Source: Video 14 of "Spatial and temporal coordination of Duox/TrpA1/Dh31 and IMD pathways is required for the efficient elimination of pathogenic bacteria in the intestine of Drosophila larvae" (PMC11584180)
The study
The authors feed third-instar (L3) Drosophila melanogaster larvae with food containing fluorescent bacteria, follow the bacteria in the gut through the translucent body of the living animal, and test which host genes and immune pathways affect what happens to them.

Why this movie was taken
It is one of a set on mutants of the IMD immune pathway, which controls production of antimicrobial peptides. The single larva is a Dredd mutant (Dredd is an intracellular component of the pathway). It was fed for 1 h with yeast mixed with GFP-producing Erwinia carotovora carotovora (Ecc, an opportunistic Gram-negative bacterium), then moved without food to a glass slide in a wet chamber. Green is the fluorescence channel, in which the GFP bacteria are seen. Macroscope imaging, one image every 5 min for about 12 h; the red clock runs from about -1 h to 11 h (its zero is not explained). No scale bar.

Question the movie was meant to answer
In a larva lacking Dredd, where in the body is the bacterial fluorescence, does its position or intensity change with time, and does the larva's movement change?

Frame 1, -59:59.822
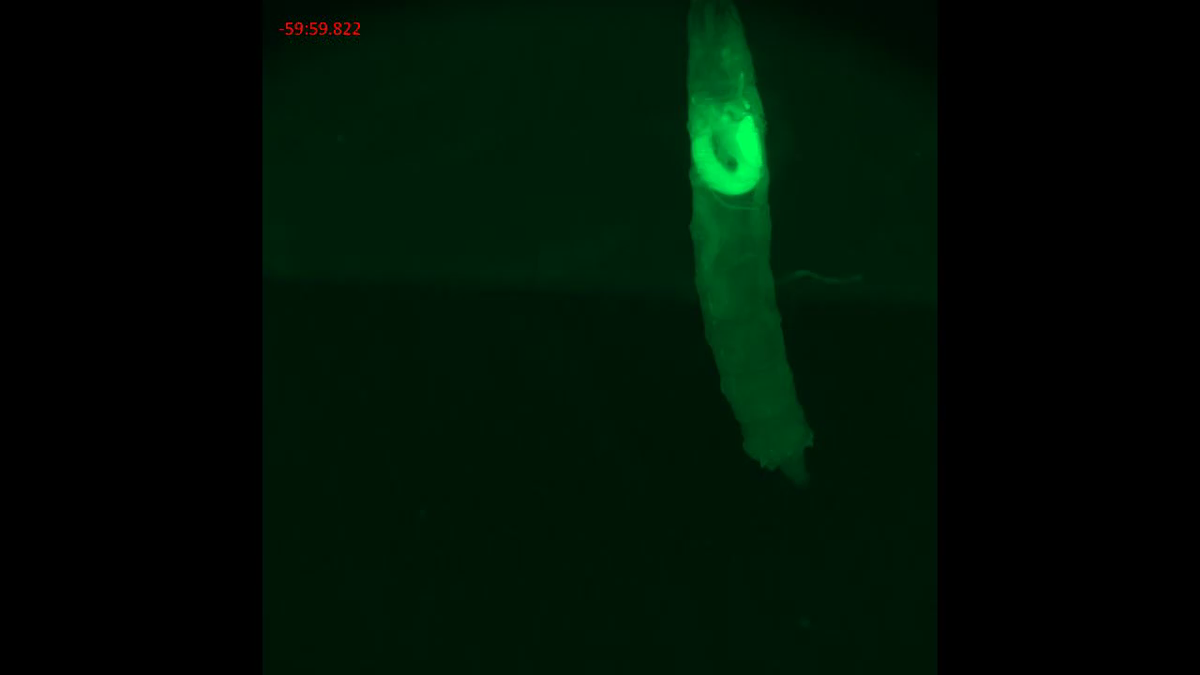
The larval gut is a muscular tube in which food passes through the foregut and proventriculus into the midgut, then the hindgut. Enterocytes secrete digestive enzymes and are separated from the meal by the peritrophic matrix, while peristalsis normally carries the contents backward. In Drosophila larvae the anterior midgut meets the acid-secreting region at a conspicuous U-shaped bend with a narrow, valve-like lumen, tied to the gastric caeca by muscular tethers (PMC2933646), so transit can be held up there. In Drosophila generally, peptidoglycan from Gram-negative bacteria such as Ecc activates the IMD pathway, where the caspase Dredd helps cleave and activate the NF-κB factor Relish, switching on antimicrobial peptide genes. Without Dredd this arm should largely fail, leaving acid, enzymes, reactive oxygen species and gut transit as possible defences. The movie tests whether swallowed bacteria stay in place, move on, vanish or multiply, and how the larva fares.

Now, after the one-hour meal, Ecc is concentrated in a single U-shaped loop of gut in the front half of the body, most likely the anterior midgut at or just before that bend if the tapered end is the head. The loop is densely filled and sharply bounded, so the bacteria appear held within the lumen. The rest of the trunk shows only a weak glow, probably mostly autofluorescence, and one flank behind the loop carries a barely brighter band; nothing there compares with the loop. The larva lies extended, but one frame cannot show whether it is moving or whether the bacteria are alive.

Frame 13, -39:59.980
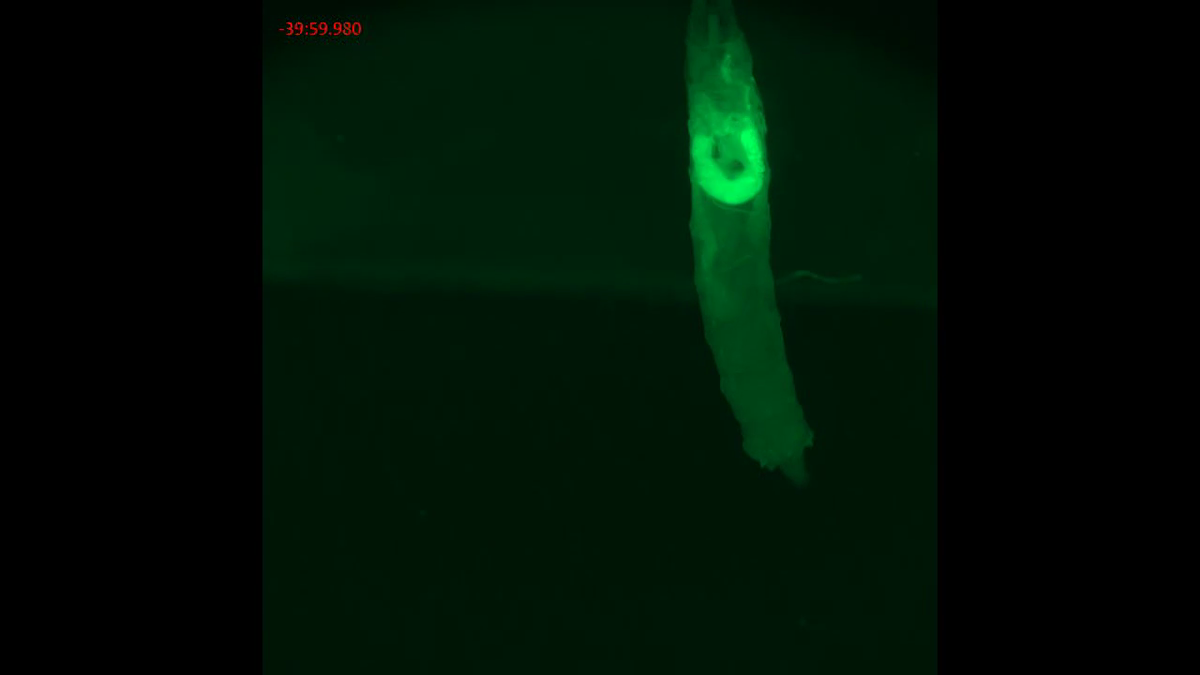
The gut keeps its bacterial load in the anterior loop while its wall and contents continue to shift. Over 20 minutes the bend of the U settles slightly tailward, and one limb narrows, dims and turns patchy, most clearly by the end, while the bend and opposite limb stay densely filled. No comparable signal appears farther back, so this looks like local rearrangement rather than passage into the posterior midgut. Contraction of the visceral muscle probably squeezes and repositions the contents. Early bacterial lysis or a limb tilting out of focus could also dim one side, and the overall load has not clearly fallen.

The larva's body outline and tail remain in almost the same place, whereas internal structures ahead of the loop change position. The animal therefore does not crawl away, but its tissues are still moving. Images five minutes apart cannot exclude brief body movements, and this stillness cannot yet be attributed to infection or to loss of Dredd.

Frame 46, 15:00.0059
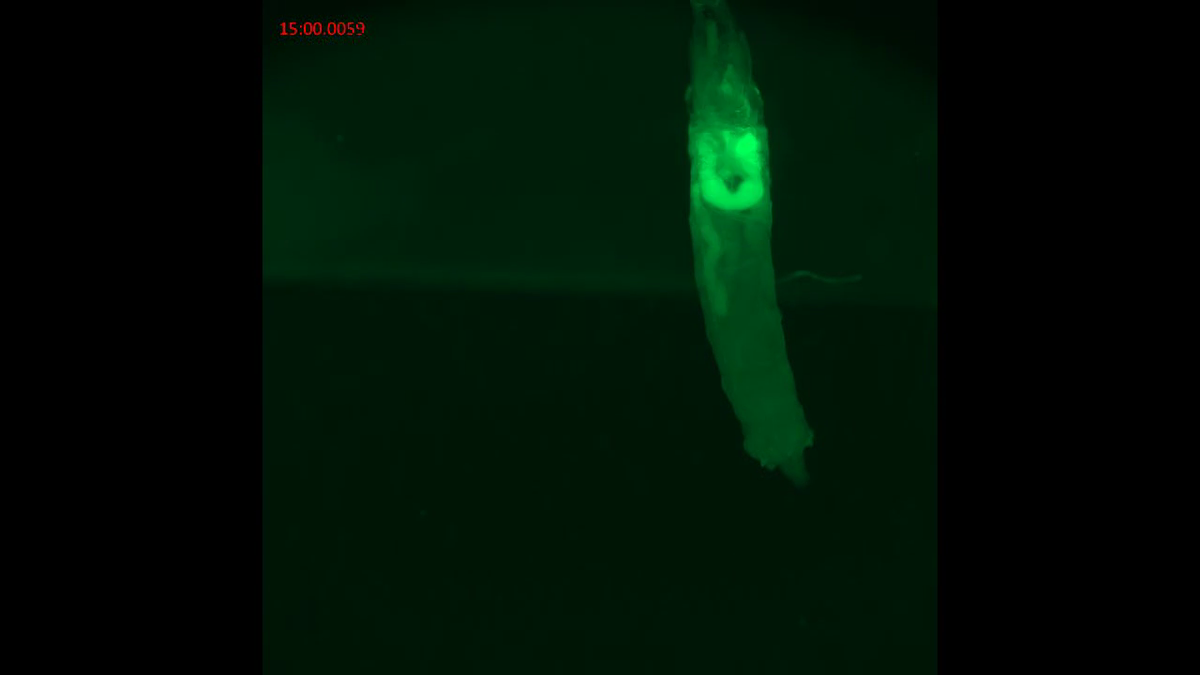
The anterior midgut still holds the Ecc load in its U-shaped loop and keeps reshaping around it. Over these 55 minutes the limbs alternately narrow and refill, and by the end one has a swollen, bright front end while the other is patchy; the bend stays filled, with little net shift. Because the limb dimming reverses, bacterial lysis now seems a poor explanation for it. Visceral muscle contraction is more likely, with body-wall movements also tilting the loop. The gut is therefore active without clearly emptying its load backward.

Behind the loop, a faint sinuous band along one flank becomes better defined. It may be posterior midgut receiving a few bacteria or released GFP, but an autofluorescent organ such as a Malpighian tubule coming into view would look similar.

The larva's front segments change shape and fold while its tail stays put, so it is still moving without crawling away. Loss of Dredd has no separable effect here without a control.

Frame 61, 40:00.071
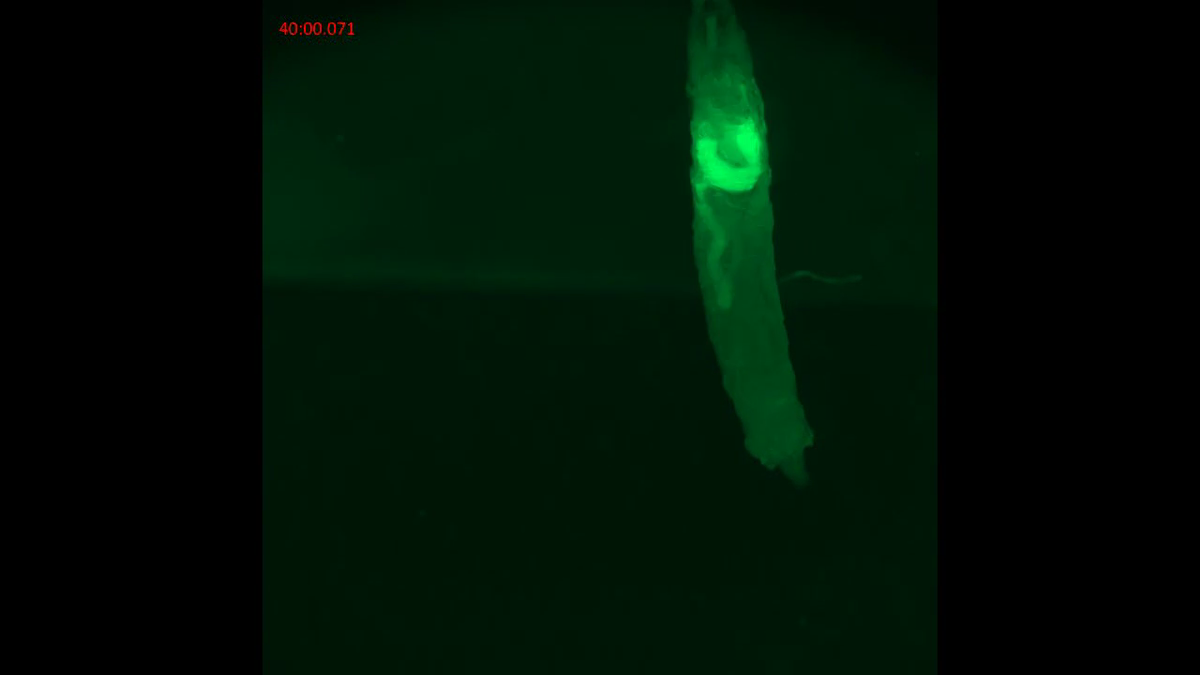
The larva keeps Ecc in the anterior midgut loop while the loop itself slides back and forth inside the body. The bend moves headward within one five-minute step, returns, holds, then moves headward again by the end, with the tail fixed throughout. That reversal argues against transit of the contents and favours contraction of body-wall or visceral muscle dragging the gut. In crawling larvae the viscera are known to slide relative to the body wall, and this is perhaps an incomplete version, since the animal does not advance.

Both limbs again widen and narrow, and end densely filled, so the bacterial load shows no clear loss or growth; the compacted loop could look brighter simply by being shorter.

The faint flank band now extends up beside the loop and shifts headward with it, though less at its rear tip. It is therefore probably an internal organ linked to the gut. Continuous midgut fits, but a Malpighian tubule is still possible, and its rear end has not advanced, so there is no sign of bacteria spreading backward.

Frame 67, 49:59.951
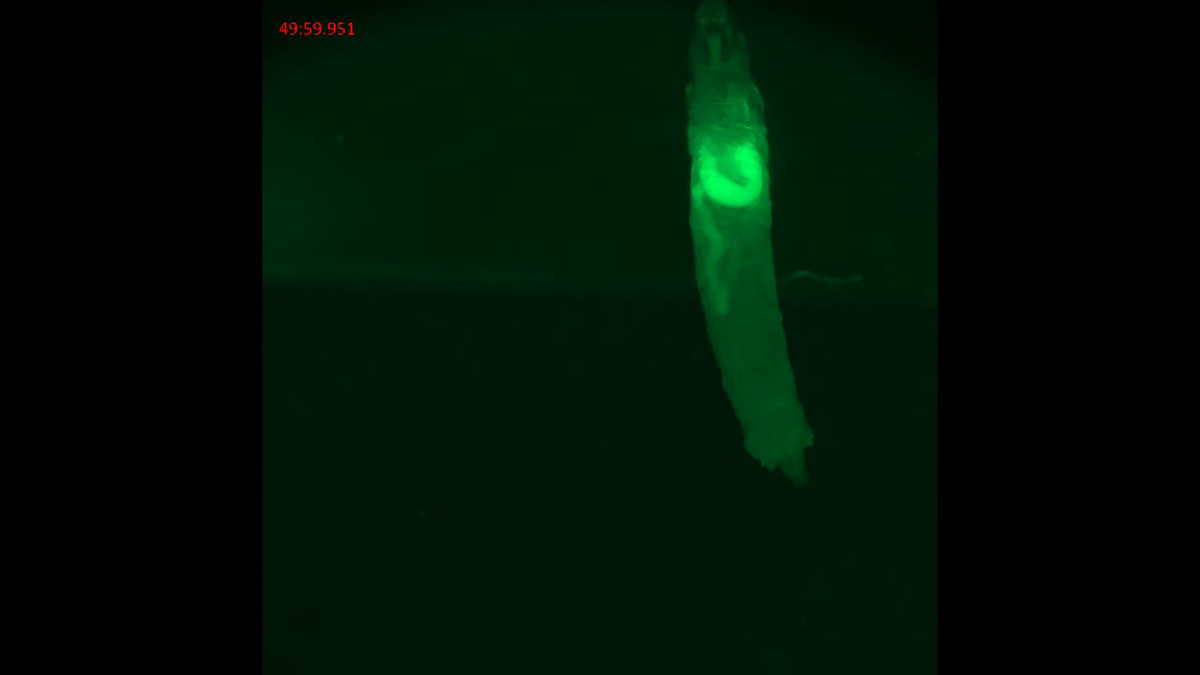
The larva is shortening its front end and pushing the bacteria-filled midgut loop backward, reversing the earlier headward slide. The head withdraws first, bringing its tip and a dark structure, probably the mouth hooks and cephalopharyngeal skeleton, into view while the loop holds position and one limb swells. Five minutes later the whole loop has shifted tailward, and the body wall just ahead of it is wrinkled crosswise. Longitudinal body-wall muscles probably shorten these segments, buckling the cuticle and displacing the viscera. The tail stays fixed, so this is still movement in place. The dark head structure also supports the earlier orientation, and with it an anterior midgut location.

Ecc moves with the gut rather than along it: the U remains continuous and densely filled, with no new signal behind it and no clear loss or growth. The swollen limb becomes less bulky by the end, consistent with local squeezing or tilting. The flank band's rear tip barely moves, so it still gives no evidence of transit.

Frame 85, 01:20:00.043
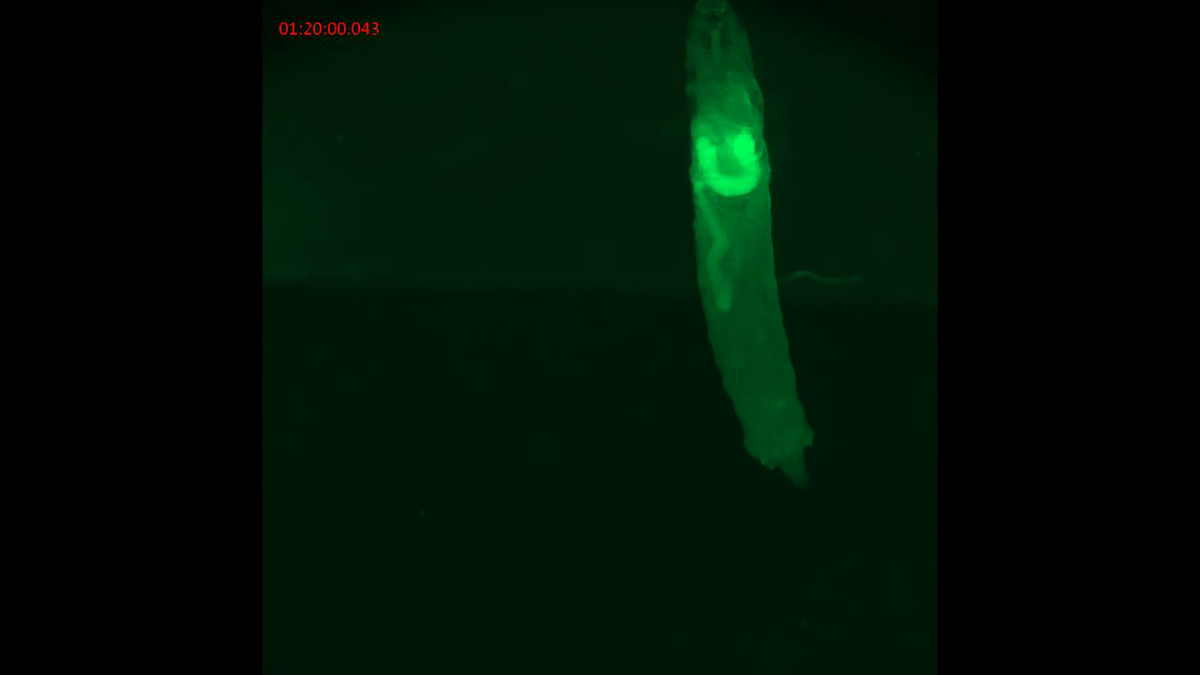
The larva keeps the Ecc load in its anterior midgut while repeatedly sliding the loop to and fro. The loop first sits tailward, moves headward at about 1 h 05, returns five minutes later, then shifts headward again as the front segments re-extend and their crosswise wrinkles smooth out. The tail stays anchored. Rhythmic body-wall contraction, probably combined with visceral muscle activity, would explain this coupling of head and gut, although five-minute sampling cannot give its true rate.

The flank band straightens in front when the loop moves headward and kinks when it returns, while its rear tip hardly moves. It therefore behaves like a tube tethered to the loop, fitting either continuous midgut or an attached Malpighian tubule.

The bend ends slimmer and both limbs have bright front ends, probably because contents are redistributed within the loop. With no bright load appearing behind, the bacterial signal is still retained without obvious clearance or growth, and the larva is clearly still moving.

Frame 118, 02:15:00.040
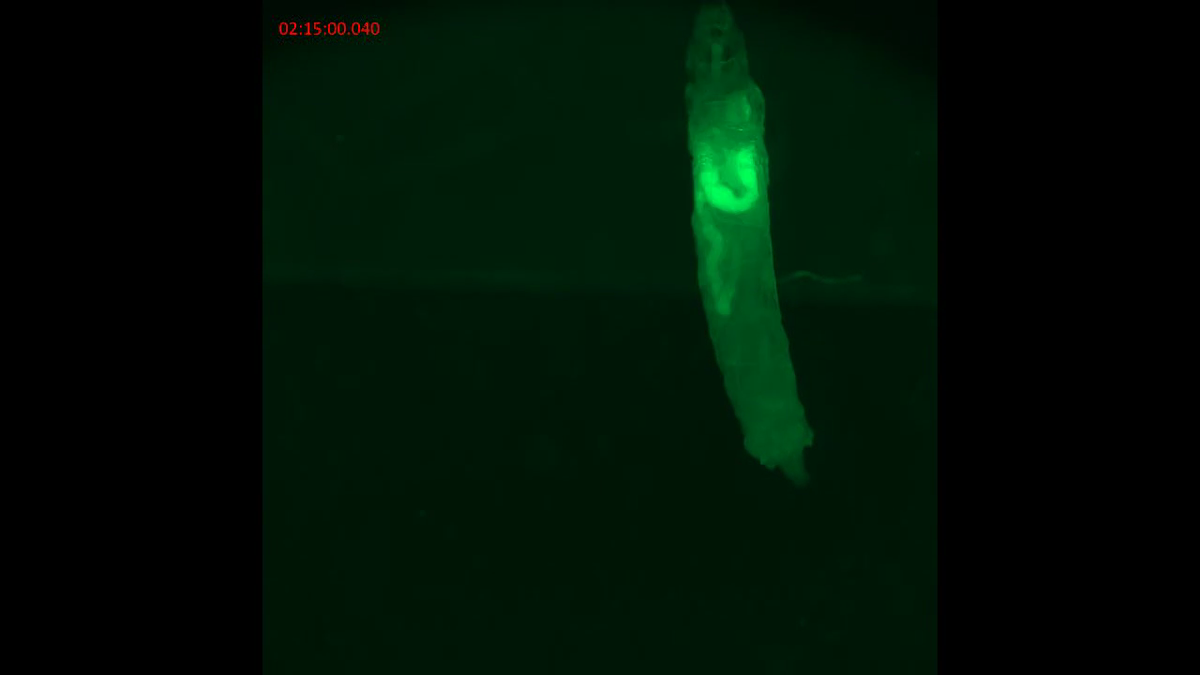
The larva still retains Ecc in the anterior midgut more than three hours into the recording, while rearranging the load inside the loop. The front end of one limb holds a bright, rounded bulge at 1 h 30 that changes shape over the next half hour, while the bend alternates between rounded and flattened. Visceral muscle probably squeezes the contents to and fro locally, because the bulge reshapes even between 1 h 45 and 2 h 05, when the loop hardly moves.

By 2 h 15 the front segments have shortened again, the cuticle ahead of the loop is wrinkled and the whole loop has moved tailward, repeating the earlier body-wall contraction. The bulge is now less distinct, but folded cuticle over the limb ends could blur it, so this is not evidence of bacterial loss.

The flank band now seems to have a fainter second strand meeting it at the rear, so its "tip" may be a hairpin turn. Folded midgut fits this best: the anterior Malpighian tubules also loop, but in embryos their bend leads toward the head (PMC3898071), whereas this one points toward the tail. The band and its tip have brightened by roughly a tenth up to 2 h, somewhat more than the opposite flank. A little bacterial material or free GFP may be entering it, though autofluorescence would look the same and it stays far dimmer than the loop.

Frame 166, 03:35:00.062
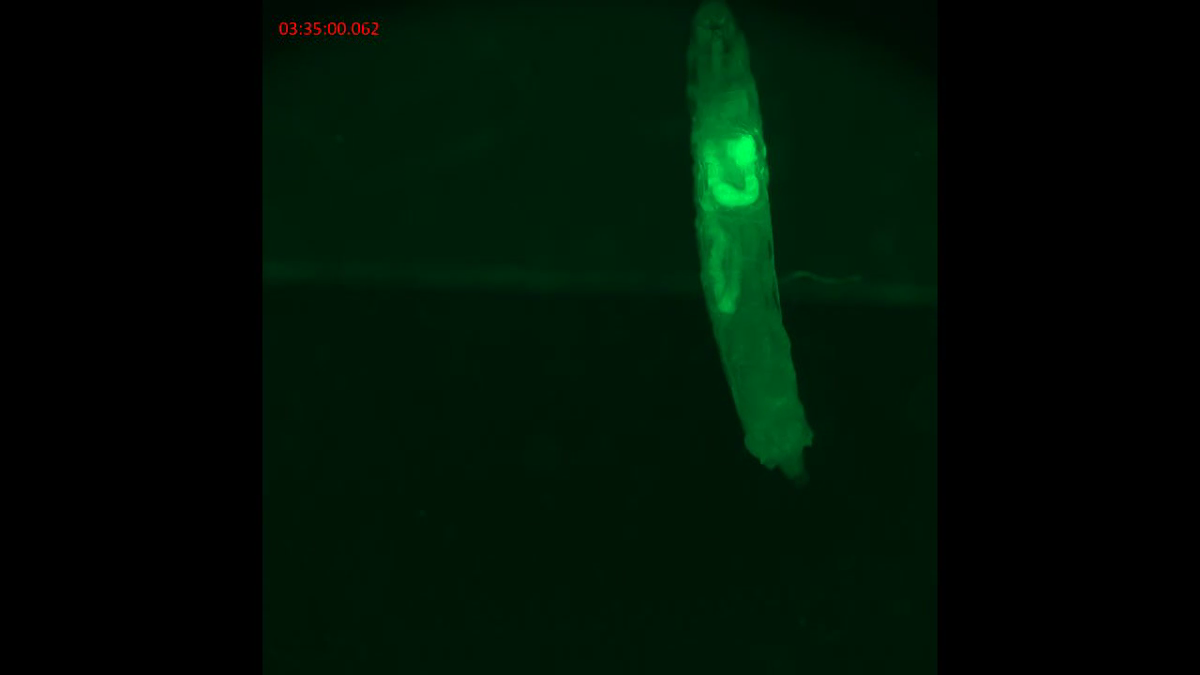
The larva still holds its Ecc load in the anterior midgut, but signal now also builds up behind it. The hairpin's tip gains about 30% and the rear trunk about 15% over these 80 minutes, while the animal is still moving. A broad rise in the trunk suggests that GFP released from lysed bacteria is crossing the gut wall into the body cavity, and the hairpin's rise that some enters the next stretch of midgut; growing autofluorescence of stressed tissue could produce both. Neither change comes as a moving front, and the hairpin remains much dimmer than the loop.

Within the loop, the lumen shifts its load between a front pouch and the bend. The bulge at the front of one limb reappears by 2 h 25, becomes less distinct by 2 h 55 when the head segments shorten and the loop slides tailward, then rounds up again from 3 h 05. By 3 h 35 a narrow stretch separates it from a slimmer bend, while the opposite limb is thin and patchy. Its return at the same place suggests a distensible region that visceral muscle fills, although a gut fold seen end-on could look similar.

The front segments have re-extended and the tail stays anchored, apart from a very slight drawing-in of its tip from about 3 h 30. The slimmer bend is explained mainly by redistribution, with a small loss of GFP also possible.

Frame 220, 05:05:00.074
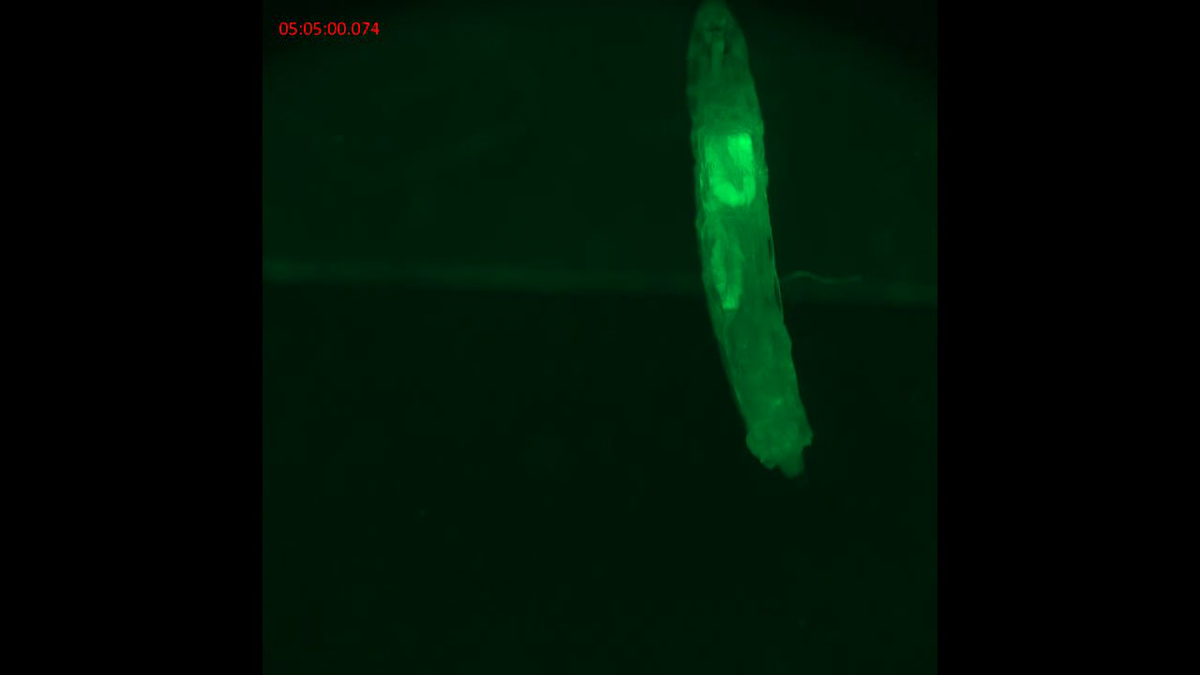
The larva stops moving almost at the start of this interval, at about 3 h 40, and stays quiet. Until then the midgut loop jumped by up to several percent of body length between images; afterwards each step is well under 1%, and even these small shifts fade by 5 h, with the front segments extended. Body-wall contraction has therefore ceased or become too brief to catch. Infection, starvation or exposure on the slide could each cause this, and one mutant cannot separate them.

The Ecc load remains in the anterior midgut but starts to dim: the pouch and bend each lose just under a tenth, mostly after 4 h 15. Meanwhile the rear trunk gains about 15%, continuing a rise that began before the larva went still. Bacterial lysis with GFP passing through the gut wall would explain both changes, but rising tissue autofluorescence could account for the trunk.

The rounded pouch becomes a narrower wedge, the opposite limb looks broader and more diffuse, and the loop's edges blur. Lengthwise striations, probably body-wall muscle, now overlie the loop, so some of the blur may come from overlying tissue. The hairpin behind the loop changes little in brightness and its tip does not advance, so there is no bulk transit and no sign of outgrowth.

